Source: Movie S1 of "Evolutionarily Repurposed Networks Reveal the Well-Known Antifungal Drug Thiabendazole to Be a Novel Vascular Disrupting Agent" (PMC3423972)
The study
The authors test whether thiabendazole, a drug long used against fungi and worms, affects blood vessels, using Xenopus laevis (frog) embryos, cultured human endothelial cells and tumour xenografts in mice.

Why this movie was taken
It is the reference recording of the vasculature without the drug, for comparison with drug-treated embryos filmed in other movies. It shows a living transgenic kdr:GFP Xenopus embryo, in which GFP under a kdr enhancer/promoter fragment labels vascular endothelial cells (green on black). Single panel, time-lapse confocal fluorescence microscopy. The matching figure describes animals kept in 1% DMSO (solvent control) from stage 41 and shown at stage 46; the movie caption itself does not name the treatment, so the DMSO control is inferred. The paper says such imaging ran for up to 20 h; the frame interval and this movie's exact duration are not given. No clock, labels or scale bar are visible in the supplied frames.

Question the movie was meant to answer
What do the GFP-labelled vessels and their cells do over hours in a living embryo not given the drug?

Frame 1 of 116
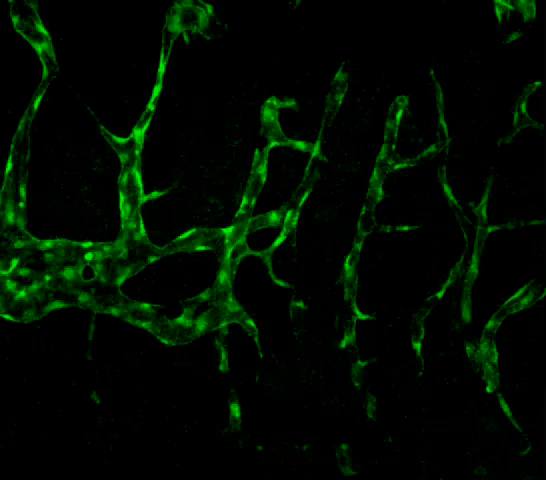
Endothelial cells form the walls of this tadpole's vessels, and because they switch on the VEGF receptor-2 gene *kdr*, the kdr:GFP reporter shows those walls while surrounding tissue stays dark; blood carries no separate label, so flow is not reported. A broad trunk, probably the posterior cardinal vein or its plexus, gives off a series of thinner, roughly parallel vessels that are probably intersomitic, running between muscle blocks; in *Xenopus*, intersomitic veins sprout from the posterior cardinal vein and grow dorsally between somites (PMC1766927). In vertebrate embryos generally, VEGF draws out sprouts led by filopodia-bearing tip cells; stalk cells follow, open a lumen and join neighbours. Maintaining those tubes then depends on endothelial adhesion and cytoskeletal tension, including Rho signalling. The recording asks how stable and how active this network is without the drug, setting the baseline for judging thiabendazole.

At the start the network is established but probably still remodelling. Paired bright walls flank dimmer interiors in the larger vessels, consistent with open lumens, and brighter ovals are probably endothelial cell bodies or nuclei; one rounder body sits beside a tiny hole in the trunk. Endothelial bridges already link neighbouring vessels around avascular gaps, from that tiny hole to a large loop beside the trunk. Thin, tapering side branches look like sprouts, though one frame cannot distinguish extension from retraction. Some isolated segments may simply leave the imaged depth, so gaps are not evidence of breakage.

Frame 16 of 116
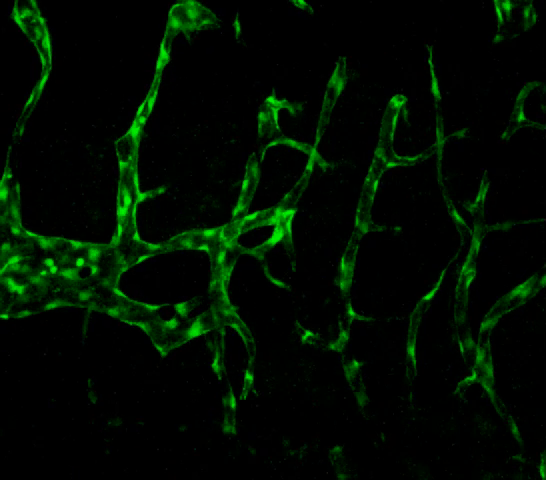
Endothelial cells are actively exploring and remodelling the network even without the drug, while the main trunk and its large avascular loop hold their layout. Below the loop, a sprout advances step by step into avascular tissue and now carries a bright, probably cell-body-rich, region near its tip, so this looks like cell migration as well as filopodial probing. Other sprouts do the opposite: the long spike on the second upright vessel pulls back through a broad web into a blunt shoulder enclosing a small dark space. Probably, actin-driven protrusion is winning where VEGF and matrix contacts sustain it, and contractility is winning elsewhere.

Elsewhere, a cross-branch extends past its neighbour, and a vessel base puts out a side process toward a nearby isolated cell. The smooth lower trunk wall is drawn into a point, suggesting a new sprout or local tension. Gaps opening in two upright vessels may be thinning or shifts in depth, so they do not establish disassembly.

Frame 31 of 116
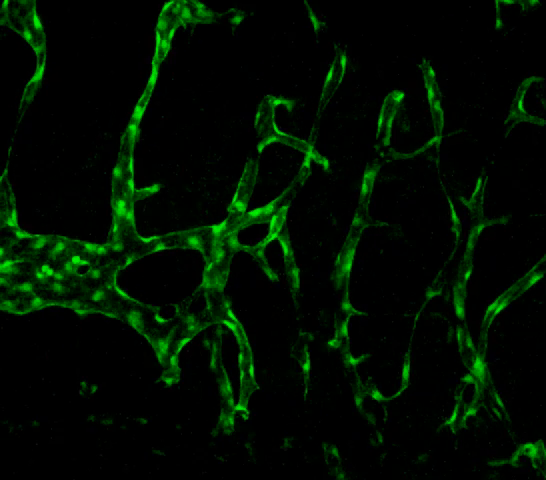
The endothelium is now turning exploratory sprouts into vessel structure. The point on the lower trunk wall has lengthened into a broad-based sprout with a ragged tip; bright, probable cell bodies fill its base. That favours sprouting with cells following the leader over the local tension I offered earlier. Below the loop, the advancing sprout has widened between paired walls, suggesting a lumen is extending behind it, and its tip now meets the neighbouring descending vessel.

Farther along the series, a segment hanging from the slender vessel beside the far vessel is drawn out until its upper link parts. It spreads a branched foot, regains a thin link above, then reaches sideways, so that a thin arc now runs to the next upright vessel, probably an early anastomosis. Such contacts generally need cadherin junctions before they become perfused; neither is visible here. A lone cell has meanwhile lost its side link and aligned with a thickening sprout above it.

Selection runs both ways: the far vessel spreads a ragged, branched foot at its lower end while its long side process shortens, and fragments mark a gap at a branch point, perhaps pruning, though a depth shift remains possible.

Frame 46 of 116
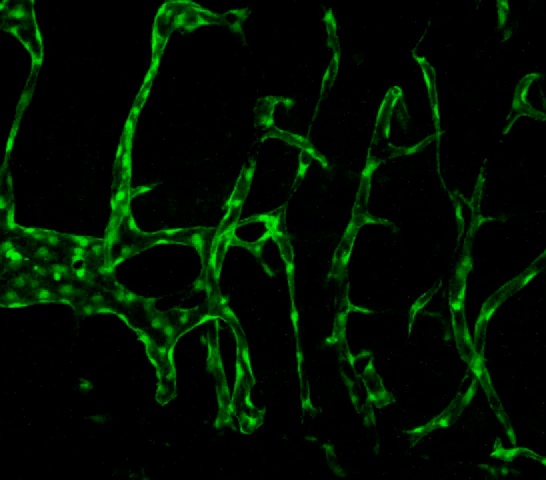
Endothelial cells are now probably dividing as well as reshaping the network. The lone cell draws into a compact, bright oval, stretches along the sprout's axis, then resolves into two bodies that move apart. The upper one merges with the sprout above and the lower one leads the tip, leaving one continuous slender vessel. This sequence fits division: in zebrafish, sprouting endothelial cells round up, pinch in two and form a new junction between the daughters (PMC4610218). A chromatin label would confirm it.

The thin arc I called an early anastomosis did not last. It parts midway and its lower half recoils beside one upright vessel, suggesting the arc was under tension and its adhesion failed. That cell then rounds into a bright ball, splits into lobes and spreads again as a webbed sprout, which may be a second division. The upper part leaves an isolated spindle.

The trunk sprout has become longer, with paired walls and a blunt end, so a lumen is probably following its leading cells. The far vessel's ragged foot has resolved into two smooth branches.

Beneath the large loop, small holes have enlarged and merged, leaving a fine endothelial strand. This resembles intussusceptive remodelling, where tissue gaps divide a broad vessel, though flow is not visible. The branch-point gap is closing along the main vessel, so it was not lasting loss there, though the side branch is still faintly joined.

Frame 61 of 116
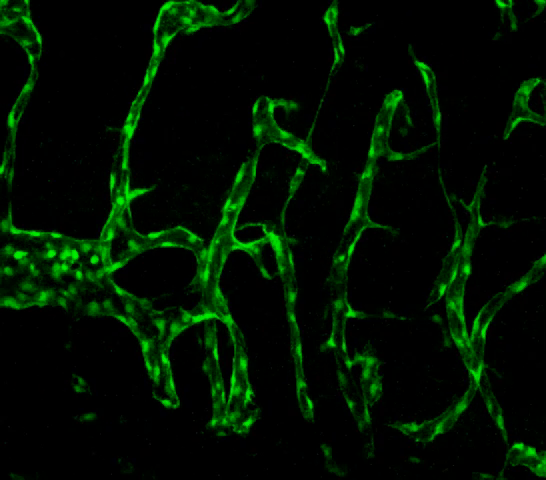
Endothelial cells are now turning a thin thread into a tube. The slender vessel descending from the small loop widens in sequence, first near the loop and then, after a brief gap partway down, to its club-shaped tip, where paired walls suggest a lumen. Fluid pressure, cells moving down from the base, or both could drive this.

The thin connection that rises from the small loop to the cross-branch above parts midway as its cell draws into a bright, compact body. The cell then spreads as two outlines meeting at a bright boundary, and a thin link returns below it. This fits rounding and division along the vessel better than simple recoil, but without a nuclear label contraction remains possible.

Farther along, an upright vessel's side process reached the isolated spindle, but only a faint, broken thread remains. The spindle has joined the slender vessel above instead, lying against the far vessel.

The webbed sprout has shrunk and the strand beneath the large loop is fraying. The tiny trunk hole has narrowed to a slit about a fifth of its starting area, with bright round cells crowded around it.

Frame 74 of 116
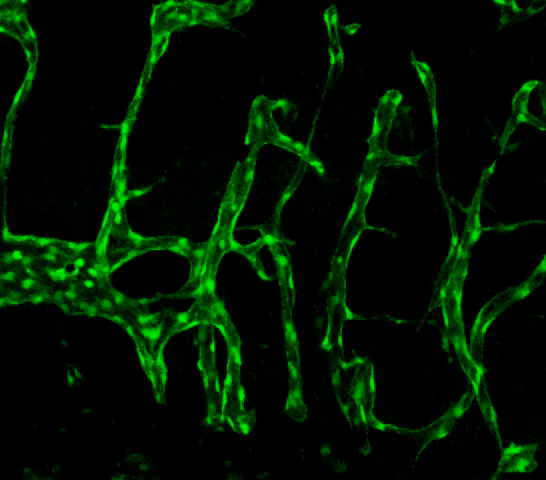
Endothelial cells are now closing gaps between vessels by tip-to-tip fusion. One of the far vessel's lower branches advances to the webbed sprout on its neighbour, makes contact about midway through this interval, and stays joined as a slender arc. The far vessel's upper tip later meets a process descending from the small looped vessel above it. In other vertebrates, such contacts are sealed by VE-cadherin junctions before a lumen opens through them. Neither junctions nor flow can be seen here, and the earlier arc shows that contact can fail.

The strand beneath the large loop, which I described as fraying, breaks and then re-forms as a continuous bridge above a narrowing slit, so cells can repair these partitions. The tiny trunk hole stays open but small, ringed by bright round cells.

Growth remains selective. The trunk sprout narrows from a blunt tube to a point, probably its lumen collapsing as the tip cells contract. The process reaching toward the spindle keeps about the same length with a bright bead near its end, while the spindle sends a fine spike down to meet it.

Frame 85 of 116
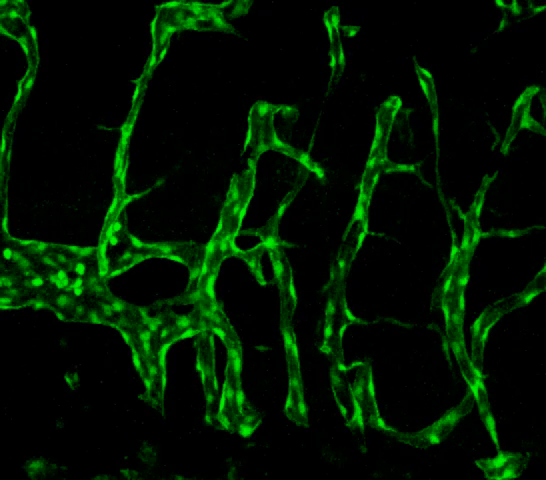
Endothelial cells are now reinforcing one new connection and dropping another. The arc between the webbed sprout and the far vessel's lower branch thickens along much of its length, and the branch's free spike disappears. Cells are probably moving onto the bridge from the far-vessel side, which makes this the most durable fusion so far. The contact at the far vessel's upper tip, in contrast, parts early and stays open. The spindle's downward spike withdraws, so the faint thread that reached toward it now lines up with a curved process beside the far vessel, with a small gap still between them.

The trunk sprout broadens again and ends in a ragged, spread tip, so its narrowing was reversible and my lumen-collapse reading was premature. Beneath the large loop, the strand thickens while the slit shrinks to a small hole, the opposite of the intussusceptive splitting I suggested.

Bright round cells cluster more tightly around the tiny trunk hole, which widens slightly. They shift position more freely than wall cells, so they may be GFP-positive cells lodging in the lumen beside a tissue pillar, though rounded endothelial cells remain possible.

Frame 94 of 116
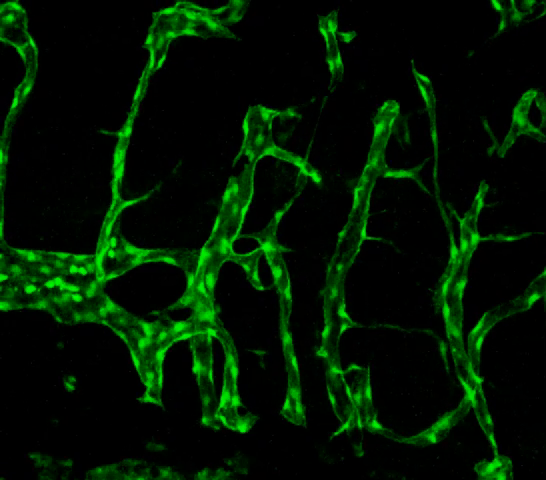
Endothelial cells are repeatedly letting go and regripping weak partitions while stronger links hold. The strand beneath the large loop, which I described as thickening, detaches from the trunk early, persists as a free spike anchored on the neighbouring upright vessel, then extends back to touch the trunk by the end. Losing one end without losing the whole strand points to a failed contact, probably followed by renewed actin-driven protrusion.

The arc between the webbed sprout and the far vessel's lower branch stays joined throughout. The faint side thread closes its gap and now runs continuously to the curved process beside the far vessel, another apparent tip-to-tip contact. Above it, a side branch forks, and its lower prong reaches the slender vessel beside it, though fusion is unproven. The trunk sprout draws back slightly onto a flared foot.

The round cells keep regrouping within the trunk, while two remain in the pocket at the second upright vessel's base. This fits loosely held cells in the lumen, perhaps trapped where flow is slow, but flow cannot be seen.

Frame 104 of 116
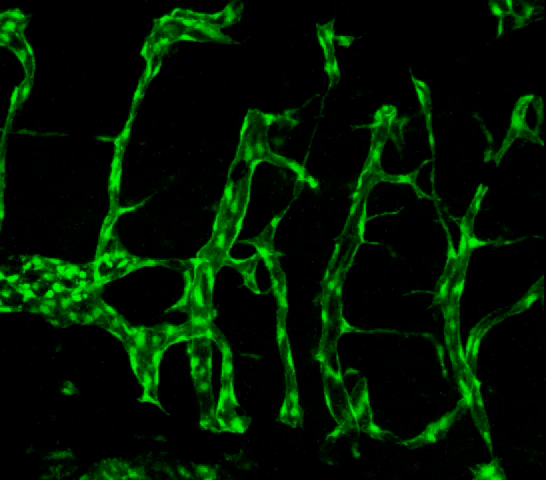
Cells in the main trunk abruptly change state, the largest change so far. Within a few frames scattered bright bodies become a crowded, irregular mosaic, and the pocket at the second upright vessel's base now holds several elongated cells instead of two. Mean GFP brightness in the trunk rises by roughly a quarter while its visible area shrinks somewhat, so total signal grows little. That fits cells contracting and rounding at least as well as new cells arriving or stalling in a slow-flowing lumen, and the bright, shape-changing bodies make wall cells harder to dismiss than I implied.

Partitions are weakening. The strand beneath the large loop loses the trunk again and shortens to a spike, so the slit opens into the loop, while the bridge above the loop thins where it meets the next upright vessel. The arc from the webbed sprout has also thinned to a thread near that sprout, tempering my "most durable" judgement. The side thread to the curved process parts briefly, then rejoins.

Exploration continues: the forked branch's lower prong thickens against the slender vessel, and fresh spikes emerge, including one from the first upright vessel pointing toward a spike on the second.

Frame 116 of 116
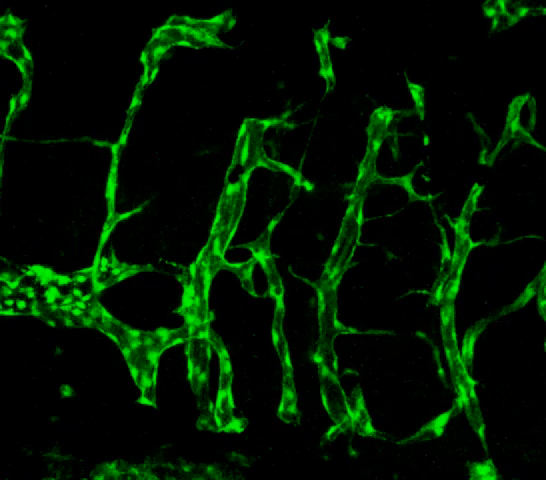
Endothelial cells end the recording still making and losing fine connections while the large tubes persist. The facing spikes of the first and second upright vessels meet about midway through this interval and stay joined as a continuous thread, a new tip-to-tip contact, and the upright vessel next beyond the small loop puts out a fresh side sprout.

Other links are failing. The slender vessel near the far vessel thins, then breaks into beads, leaving the cell at its upper end shrunken. The bridge over the large loop also becomes a dotted trail, and the side thread to the curved process parts early and its gap widens. Beading suggests membrane fragmenting as cells withdraw, though cell death or stress from long imaging could look similar. The strand beneath the loop has retracted to a stub.

In the trunk, bright bodies become more clumped and separated by dark spaces while the trunk's visible area falls further and its total signal stays about the same. That favours contraction and rounding somewhat over simple filling, but their identity remains unresolved.

So without the drug, local breakage is common, but I see no general collapse of the larger vessels.

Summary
Endothelial cells build this network by sending out motile sprouts, probably dividing within them, widening some into tubes and fusing or withdrawing others. The *kdr*:GFP reporter shows the cells, not blood flow. Times are frame numbers because the interval is unknown.

From frames 1 to 31, cells probe avascular tissue. The trunk sprouts, and descending sprouts gain paired walls that suggest lumens. Between frames 34 and 38 a lone cell rounds up and becomes two bodies that join the slender vessel from the small loop, probably a division; similar rounding follows at frames 37 to 40 and 53 to 55. A thin arc parts and recoils at about frame 35, probably because a tensed contact failed. By frame 74 the slender vessel has become a longer, wider tube, and another arc joins the webbed sprout to the far vessel's lower branch. That arc thickens by frame 85 but is thinned to a thread again by 104 and through 116. The strand beneath the large loop repeatedly detaches and regrips before retracting. The labelled area grows by about 60% up to frame 80, partly perhaps through brighter GFP, then levels off.

From about frame 96, bright bodies crowd the trunk. By 116, a thread joins the first two upright vessels while several fine links are beaded or broken. The trunk and most large tubes persist.

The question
Without the drug, labelled endothelial cells keep the main vessels in place while continually extending, retracting, joining and separating finer processes. The movie answers this clearly for vessel layout: frames 1, 31, 74 and 116 show growth of descending tubes without general collapse. It answers only partly for cell behaviour. A few sparse cells can be followed through rounding and probable division, but most cells, junctions, lumens and flow are not resolved. Rates cannot be given without a frame interval.

Stability is not complete. Late beading, broken links and the altered trunk (frames 96 to 116) mean that local breakage alone is not evidence of a drug effect; nor is one rounded cell, because cells here round and spread again. In the drug-treated recording (Movie S2), by contrast, whole bridges break and many cells round into separate balls by about frame 30, and most stay so to the end. One embryo, with control treatment inferred, cannot define the normal range.

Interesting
1. Bright bodies crowd the trunk after about frame 96. They could be GFP-positive cells stalled in its lumen, or wall cells rounding as contractility or phototoxic stress rises. The trunk's visible area falls while its total GFP changes little, which leans toward contraction. Confidence in the change is high, in its cause low. Nuclear and blood-cell reporters, a death marker and reduced light exposure would separate these.

2. The second upright vessel narrows to about half its width, mostly after frame 74, while the third remains broad. Uneven flow might favour one route, as in other vascular beds, though local tension or depth could contribute. Confidence in the narrowing is high, in a flow cause low. Tracer injection, then slowing the heartbeat, would test it.

3. Several descending sprouts stop at a similar level by about frame 61 and stay there through 116, with blunt or spread ends, although a vessel below the loop was already at that level at the start. A repulsive cue, a limit of VEGF supply or a tissue barrier could halt them, or they may turn out of the imaged depth. Confidence is moderate for the shared stop, low for a cue. Deeper stacks, guidance-gene mapping and semaphorin-plexin disruption would test this.

